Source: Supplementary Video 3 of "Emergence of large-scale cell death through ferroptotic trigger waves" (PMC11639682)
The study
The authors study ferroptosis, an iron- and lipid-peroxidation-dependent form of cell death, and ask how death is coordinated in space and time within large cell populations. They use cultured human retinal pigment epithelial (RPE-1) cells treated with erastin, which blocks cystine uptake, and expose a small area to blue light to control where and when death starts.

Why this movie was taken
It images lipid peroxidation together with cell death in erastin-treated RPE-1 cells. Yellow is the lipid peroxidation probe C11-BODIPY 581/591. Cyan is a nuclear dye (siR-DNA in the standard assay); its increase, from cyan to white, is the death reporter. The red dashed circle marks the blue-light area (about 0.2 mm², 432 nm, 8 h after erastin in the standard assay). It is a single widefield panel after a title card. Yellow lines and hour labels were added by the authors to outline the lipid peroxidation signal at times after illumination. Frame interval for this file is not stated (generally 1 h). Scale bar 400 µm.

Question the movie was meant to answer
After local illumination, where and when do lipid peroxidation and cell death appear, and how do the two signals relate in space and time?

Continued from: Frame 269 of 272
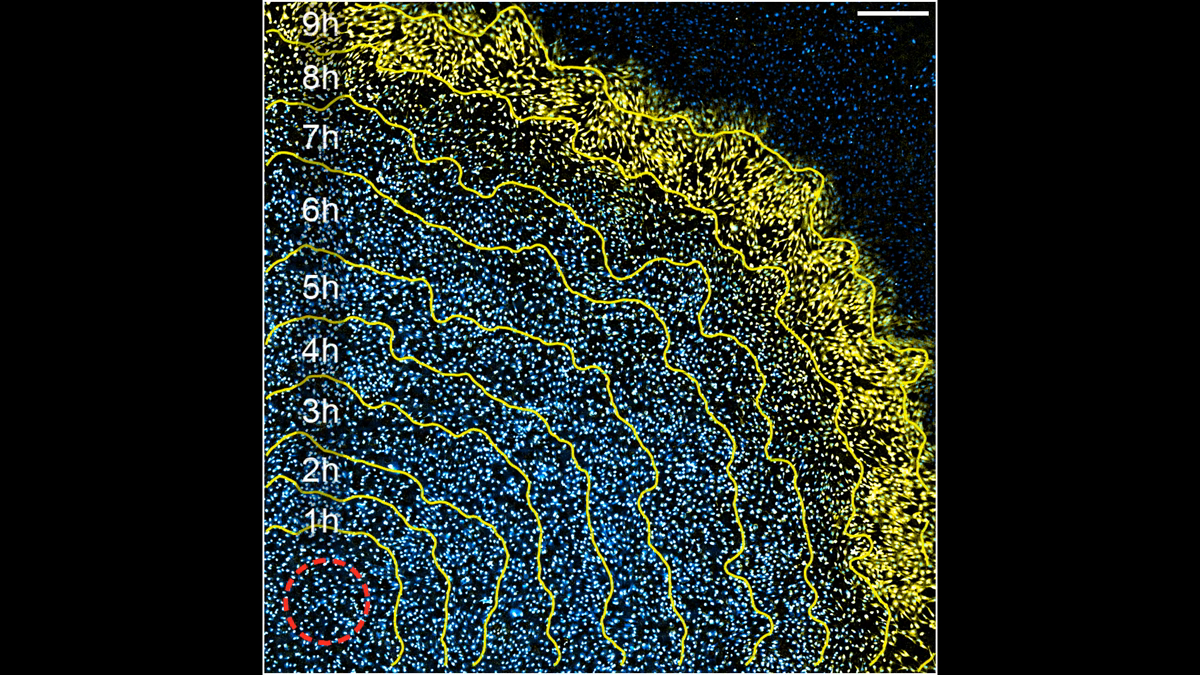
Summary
Erastin blocks cystine import in RPE-1 cells, which from other work depletes glutathione and weakens GPX4's control of iron-driven lipid peroxidation. At 0 h the sheet held at baseline, with little C11-BODIPY signal and low siR-DNA. By 1 h cells in and just beyond the illuminated patch were strongly oxidised, and some were already collapsing. Oxidation then advanced through unlit cells as a steep front, reaching about 1.3 mm from the patch centre at 4 h, 2.4 mm at 7 h and 3.7 mm on the diagonal by 10 h. It moved at about 4 µm/min until 3 h and about 6–7 µm/min from then on, without slowing; a review gives about 5.5 µm/min for such waves (PMC13503882). siR-DNA began to rise within about 10–20 min of oxidation. Cells stayed strongly oxidised for an estimated 70–90 min, then became compact remnants with bright nuclei and later lost most C11-BODIPY signal. Oxidised cells probably ignite primed neighbours, so the trigger renews itself as it travels. The far corner was still at baseline when the movie ended.

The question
The movie answers where and when clearly. Both signals appear first at the patch (1 h, frame 132), then spread outward in arcs, with lipid peroxidation leading. The death signal follows in two steps: siR-DNA is about halfway up within 50–100 µm of the front and near its plateau by 300–400 µm, while collapse and loss of C11-BODIPY trail by roughly 350–500 µm. Frames 152, 164 and 204 show this order in unlit cells, and the outlines in frame 269 show the sustained pace. Inside the patch the order is less certain, because both signals were present by the first hourly image. The mechanism is answered only partly. Sustained speed argues strongly against simple diffusion from the patch, but no inhibitor or erastin-free control appears here, so this movie does not prove that peroxidation drives the spread, or identify what passes between cells. In the paper's companion movies the death front slows after the iron chelator DFO, and the wave crosses cell-free gaps of 35 and 118 µm but not 156 or 224 µm, which suggests an iron-dependent signal of short range that does not need cell contact.

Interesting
First, isolated bright nuclei ahead of the front never gained an oxidised halo. Ignition may need a minimum group of oxidised cells. I am moderately unsure, since many specks changed from hour to hour and may be debris or cells that died another way. Illuminating patches from one cell to hundreds would reveal any critical size.

Second, sharp notches filled within one to two hours, so lagging cells were delayed rather than resistant, and flanking cells probably ignited them. One broad stretch, however, stayed 100–200 µm behind to the end. The cause is a guess. Mapping local density and glutathione before illumination could predict where lags form.

Third, nuclear signal rises almost with oxidation but cells collapse over an hour later, so relay may precede membrane rupture. I am fairly confident of the gap, less of its meaning, because hourly images required inferring time from distance and the early siR-DNA rise may mark membrane damage rather than death. Minute-scale imaging with a membrane-impermeant dye would test the order, and delaying rupture with osmoprotectants would show whether the front still advances.

